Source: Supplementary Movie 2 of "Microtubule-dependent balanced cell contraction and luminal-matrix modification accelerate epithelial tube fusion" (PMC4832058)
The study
The authors film living Drosophila embryos in which dorsal tracheal branches, each led by a tip cell called the fusion cell (FC), grow towards the dorsal midline to join a partner branch. They examine the roles of the cytoskeleton, cell adhesion and secretion in this process.

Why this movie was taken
It is part of the basic description of unperturbed FCs. The esg_FC-Gal4 driver expresses the microtubule marker tau-GFP in FCs and also in the peripheral amnioserosa (pAs). Signal is shown in inverted grey, so darker means more tau-GFP. The upper part is probably the dorsal view and the lower part a transverse view, as in the matching figure. Red lines marked L, T and MTOC (microtubule-organizing centre), coloured bars and printed values for cell length and MTOC position are overlaid; L and T are not defined in the text (possibly leading and trailing ends). There are 86 frames, about 1 min apart, from 0 to 1 h 25 min by the printed clock. The length of the scale bar is not stated for the movie.

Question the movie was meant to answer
How are microtubules arranged in FCs, and where does the MTOC lie within the cell over time?

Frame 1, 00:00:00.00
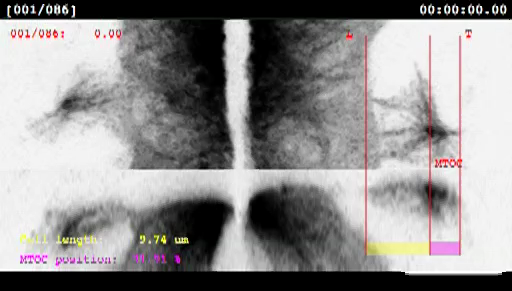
Two tracheal fusion cells (FCs), each the tip of a dorsal branch, face one another across the dorsal midline of the embryo. Normally such tip cells migrate dorsally, meet their partner, adhere and fuse, joining the left and right airways into one tube. Their microtubules can act as tracks for directed transport, including secretory cargo, so the location of the MTOC bears on how the cell organises growth and delivery toward its front. The movie asks where that centre sits as the cell advances.

At the start the partners are still far apart, with two broad sheets of tau-GFP-positive peripheral amnioserosa (pAs) between them, parted by an unlabelled midline strip. The transverse view shows the pAs extending deep on either side of that strip. The inner tips of both FCs already reach the lateral pAs margins, though overlap in projection cannot prove contact.

Each FC is already polarised: its microtubules converge on a dense focus and fan out toward the midline, most clearly in the measured cell. That cell is 9.74 µm long, and its marked MTOC lies nearer T, roughly a third of the cell length from it. Since L faces the midline, it is probably the leading end, which would place the MTOC rearward.

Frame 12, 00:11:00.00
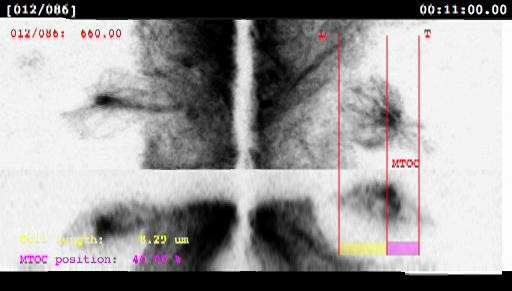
Both FCs have advanced toward the midline with their microtubule foci staying behind their fronts. The measured cell wavers for about 8 min with little net gain, then surges: by 11 min its front is about 2.5 µm nearer the midline and its MTOC about 4 µm nearer, with the rear following. Length ends at 8.29 µm and the MTOC rises to 40% from T. The ratio had wavered between about 22 and 33% before, so this one high value is not yet a lasting forward relocation. Fine microtubules trail behind the dense focus at this moment and T lies near their ends, which probably inflates the ratio. The MTOC still lies in the rear half.

The fan itself is remodelled. A long arm along the cell's flank is replaced by shorter, rounder rays, consistent with dynamic microtubules. In the partner, looser filaments gather into a narrow bundle pointing toward the midline and overlapping the pAs, probably supporting a protrusion.

The pAs margins moved in less than the FCs, so the FCs are not simply carried with them. Epidermal movement during dorsal closure could still contribute.

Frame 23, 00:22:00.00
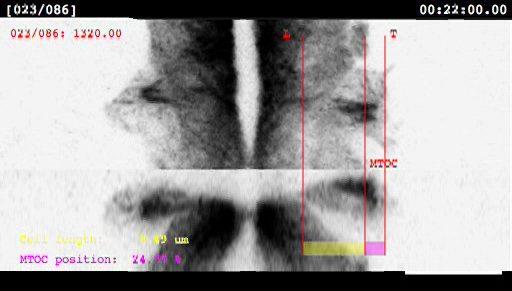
The measured FC keeps advancing in bursts, and its rear-biased MTOC is restored. Its front gains about 2 µm by 15 min, nearly stalls until 20–21 min, then surges again. The MTOC holds almost still from 13 to 18 min while the rear draws in, so its position falls from 37% to about 20%, ending near 25%. This supports reading the earlier 40% as transient. Length stays near 8 µm, so the cell translocates rather than elongating.

Its radial microtubule array condenses late into a short, dense bundle aimed at the midline, probably aligning tracks along the migration axis. The partner's long bundle persists to about 19 min, then shortens and forks as its focus moves inward, so such bundles are temporary.

Both FCs now overlap the pAs more, and the transverse view places the measured FC's front above them, probably moving over their outer face. Meanwhile the two pAs sheets nearly meet at one end of the midline strip.

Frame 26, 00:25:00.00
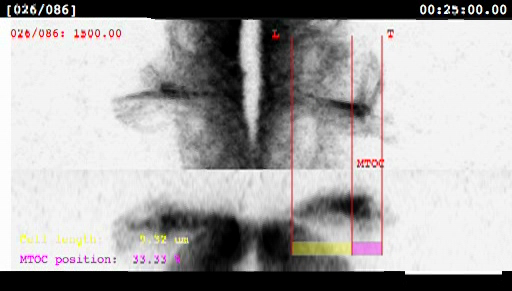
Both FCs advance while their microtubule foci shift forward inside the cell, and their arrays straighten along the direction of travel. In the measured FC, most of this shift comes in the first minute: the MTOC mark steps inward while the rear holds still and the front gains less, lifting its position from about 25% to 33%. It then holds near 33–34% while front, MTOC and rear advance together. Length rises from 8.49 to 9.32 µm, so the cell stretches modestly. The MTOC remains in the rear half, and because tau-GFP stays dense behind the mark, part of the step may reflect where the centre was placed.

The measured cell's blunt bundle becomes slender and tapers toward the midline, after forking briefly. The partner's fork becomes a long line running both ahead of and behind its focus, suggesting tension or bundling along the migration axis.

The pAs sheets now meet at one end of the strip. Their lateral margins draw in about as far as the FCs advance, so tissue-wide closure may contribute more here than earlier.

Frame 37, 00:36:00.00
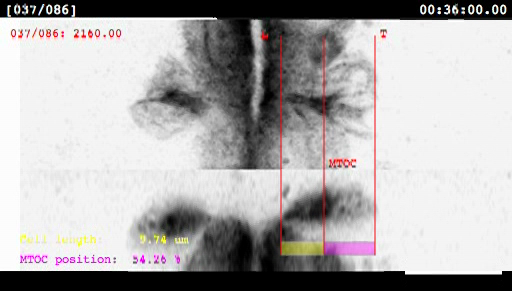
The measured FC now carries its MTOC into its front half, reversing the rearward bias of earlier notes. Its position jumps from 33% to 46% within two minutes, then swings between about 37 and 47% to 31 min, before climbing past the midpoint at about 34 min and ending at 54%. Relative to the midline the MTOC moves about 3.6 µm inward but the front only about 1.7 µm, and the MTOC–T distance grows from 3.1 to 5.3 µm, so it advances within the cell. The early swings may partly reflect mark placement, since dense tau-GFP still trailed the mark, but by 36 min the dense focus itself has moved forward.

Microtubules increasingly arch rearward from this focus around a paler region, probably the nucleus and cell body, while a short bundle points ahead. This could bring secretory traffic nearer the front, though traffic is not visible. The partner's long forward line disappears by 29 min; its focus becomes compact, then extends into a blunt wedge, with looping filaments behind.

The pAs sheets widen apart slightly, then draw together mostly after 32 min as their junction extends along the strip, so closure probably helps bring the FCs closer.

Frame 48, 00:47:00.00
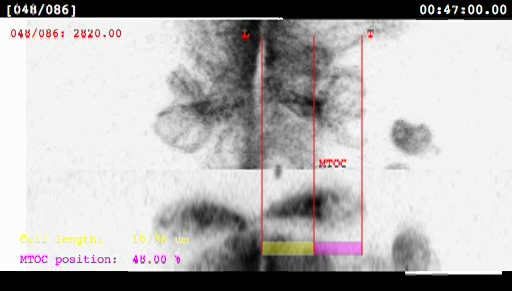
Both FCs now extend their fronts almost to the midline, closing most of the remaining gap. The measured FC first stalls: to 43 min its front only wavers, while its rear slips back and returns, briefly stretching it to 11.19 µm. Its front then surges nearly 2 µm in four minutes, and its rear draws in late.

Its MTOC stays in the front half, at 54–60%, through 45 min, then drops to 48% even though it is still advancing. The front has outrun it and the rear has caught up, so this central position reflects cell shape rather than a retreating MTOC. Rays still arch rearward from the focus.

The partner advances mainly after 40 min. Its compact focus spreads into a long band tapering to the midline, probably microtubules entering a protrusion. In the transverse view both fronts arch over the pAs, whose midline cleft fills as the sheets lie lower, consistent with continuing dorsal closure. A narrow gap remains between the fronts, so contact is not established.

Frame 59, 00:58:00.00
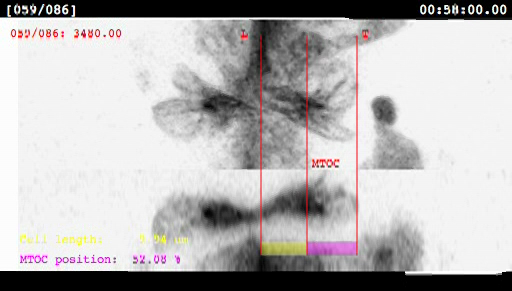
The two FCs now appear to meet at the midline, and migration gives way to internal rearrangement. In the transverse view the gap between their fronts narrows until, at about 50 min, a thin tau-GFP bridge first spans it; the bridge stays faint and uneven to 53 min and persists more firmly from 54 min. This strongly suggests contact, although neither resolution nor this marker can demonstrate adhesion or fusion. The measured FC's front barely advances, as expected if it has met its partner, while its rear draws in slightly and length ends at 9.94 µm.

Its MTOC stays near 47–49% until 51 min, rises to 57% by 53 min, then ends at 52%. Dense tau-GFP remains behind the mark, so this supports a roughly central MTOC more than a new relocation. Forward bundles reach the contact site while long rays and loops sweep rearward. The partner's array also resolves into a compact focus with a narrow forward bundle. These paired tracks could deliver adhesion or secretory cargo to the junction.

The pAs sheets close their remaining cleft beneath the FCs, consistent with late dorsal closure.

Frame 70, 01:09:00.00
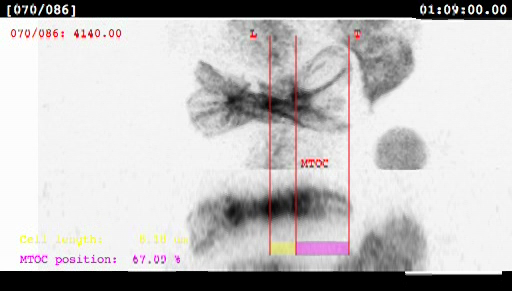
After contact, the FC pair compacts and the measured cell shifts its MTOC toward the junction. The MTOC–L distance nearly halves, from about 4.8 to 2.7 µm, mostly by 1:04, while the MTOC–T distance stays between about 5 and 6 µm. Length falls to 8.18 µm and MTOC position rises from 52% to a plateau near 67%, so the region between focus and contact shortens. L's outward drift accompanies the pAs midline and need not mean retraction.

The thin tau-GFP bridge thickens into a band linking the two foci, as parallel bundles converge on the contact. In dorsal trunk fusion, an actin and microtubule track spans the paired FCs and prefigures the lumen (PMC5028017); this band could be its microtubule part and guide secretion toward the new lumen. Continuous signal does not prove cytoplasmic mixing. Rearward microtubules spread into long arcs and a loop, probably along the cell body.

The partner's rear draws in strongly. Beneath the FCs, the pAs shrink to a faint midline strip and sink deeper, consistent with internalisation as dorsal closure ends.

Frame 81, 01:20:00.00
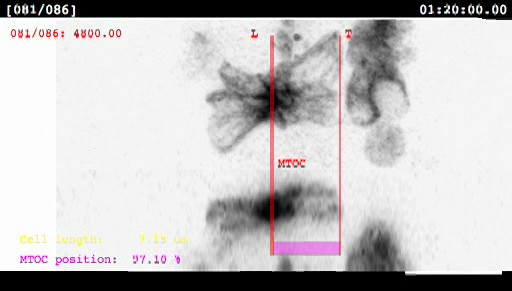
The measured FC brings its MTOC almost to the cell contact, completing the shift from its early rearward position. It does so in two steps. To 1:12 the cell itself shortens, from 8.18 to 6.84 µm, lifting MTOC position from 67% to 76% while the MTOC–T distance barely changes. The cell then lengthens again to about 7.5 µm while the MTOC–T distance grows by nearly 1.8 µm by 1:15, taking its position to 92%; it reaches 97–99% from 1:18. This second step is true forward movement within the cell, which ends at 7.15 µm.

The partner compacts too, and the two foci joined by a band become one dense hub at the junction. Microtubules spread rearward from it on both sides, bordering a pale region in the measured cell. Once merged, the foci cannot be assigned confidently to either cell. If minus ends gather at this hub, minus-end-directed transport could focus cargo at the forming lumen, though neither cargo nor lumen is visible.

The midline pAs signal fades, while nearby tau-GFP-positive bodies round up and develop hollows, perhaps degenerating amnioserosa or engulfing haemocytes.

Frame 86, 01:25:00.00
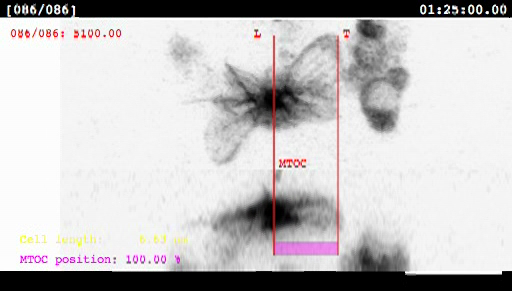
The joined FCs hold their MTOCs at the contact, completing the reversal from rear-biased during migration to junction-focused after meeting. The measured cell's MTOC position stays near 97% to 1:22, then reads 100% from 1:24. That last gain closes only about 0.2 µm, within marking precision, and the dense hub straddles the contact, so this is a plateau. Length wavers but falls from 7.15 to 6.63 µm, so slow compaction continues.

The shared hub becomes a clearer star, with thick rays spreading rearward into both cells. Finer filaments outline broad, pale lobes at the rear corners, and the partner's lobe extends. A thin line also trails behind the partner by the end, perhaps a microtubule bundle in a process running back along its branch. Such an arrangement could focus transport on the junction for lumen formation, but fusion and lumen opening remain unseen.

A nearby hollow tau-GFP-positive body gains a dense cap within minutes, still fitting dying amnioserosa or a haemocyte.

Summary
Paired FCs lead opposite dorsal branches to the midline, and their microtubule arrays reorganise as migration gives way to contact. At 0 min, microtubules fan forward from a focus in the rear third of the measured FC. To 25 min, both FCs advance over the pAs with rear-biased foci, and fans give way to temporary bundles. Early on they outpace the pAs margins, so they are not simply carried, although dorsal closure probably helps bring them together later. Between 25 and 36 min, the measured FC's MTOC moves into the front half while microtubules arch rearward, probably around the nucleus. The fronts apparently meet at about 50 min, joined by a thin tau-GFP bridge that persists firmly from 54 min. The bridge thickens by 69 min, the cells compact, and the foci converge into one hub at the junction by 80 min, held to 85 min. Such an array could focus secretion on the contact for lumen formation, but neither cargo, fusion nor lumen is visible.

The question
The movie answers this clearly for one measured FC in outline, and partly in detail. Microtubules radiate from one dense focus: first as a fan toward the midline, then as short forward bundles with long rearward arcs, finally as a star centred on the contact. The MTOC lies about a third of the cell length from T at 0 min and 25% at 22 min. It reaches 54% at 36 min, 48% at 47 min, 67% at 69 min and 100% at 85 min. Thus it moves from rear to centre to junction. Part of the late rise, to 72 min, comes from cell shortening; from 72 to 75 min the MTOC itself moves about 1.8 µm further from T. The partner's focus follows a broadly similar course but is unmeasured. Tau-GFP marks microtubules, not centrosomes or polarity, and the MTOC marks are approximate, swinging by up to about 16 percentage points within a minute.

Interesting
First, the MTOC crosses into the front half at about 34 min, well before visible contact, then advances again after it. Early signalling or thin, unlabelled protrusions could start the move, with adhesion driving the second step. I am moderately confident of the timing, but not of the cause. Filming a centrosome marker with a membrane label, then ablating the partner, would test this.

Second, rearward microtubules surround a pale region as the MTOC advances. This may place the centrosome ahead of the nucleus, perhaps through cortical pulling. I am fairly confident of the arrangement, but less so of the nucleus. Nuclear and centrosome markers, with FC-specific dynein knockdown, would test both.

Third, round tau-GFP-positive bodies appear behind the measured FC from about 40 min, and another rounds up beside the pAs at about 66–67 min and becomes hollow from about 70 min. They could be dying amnioserosa cells or haemocytes carrying engulfed debris. The second body's link to the pAs makes me lean toward amnioserosa, with low confidence. Haemocyte and caspase reporters would distinguish them, and removing haemocytes would show whether clearance affects branch joining.

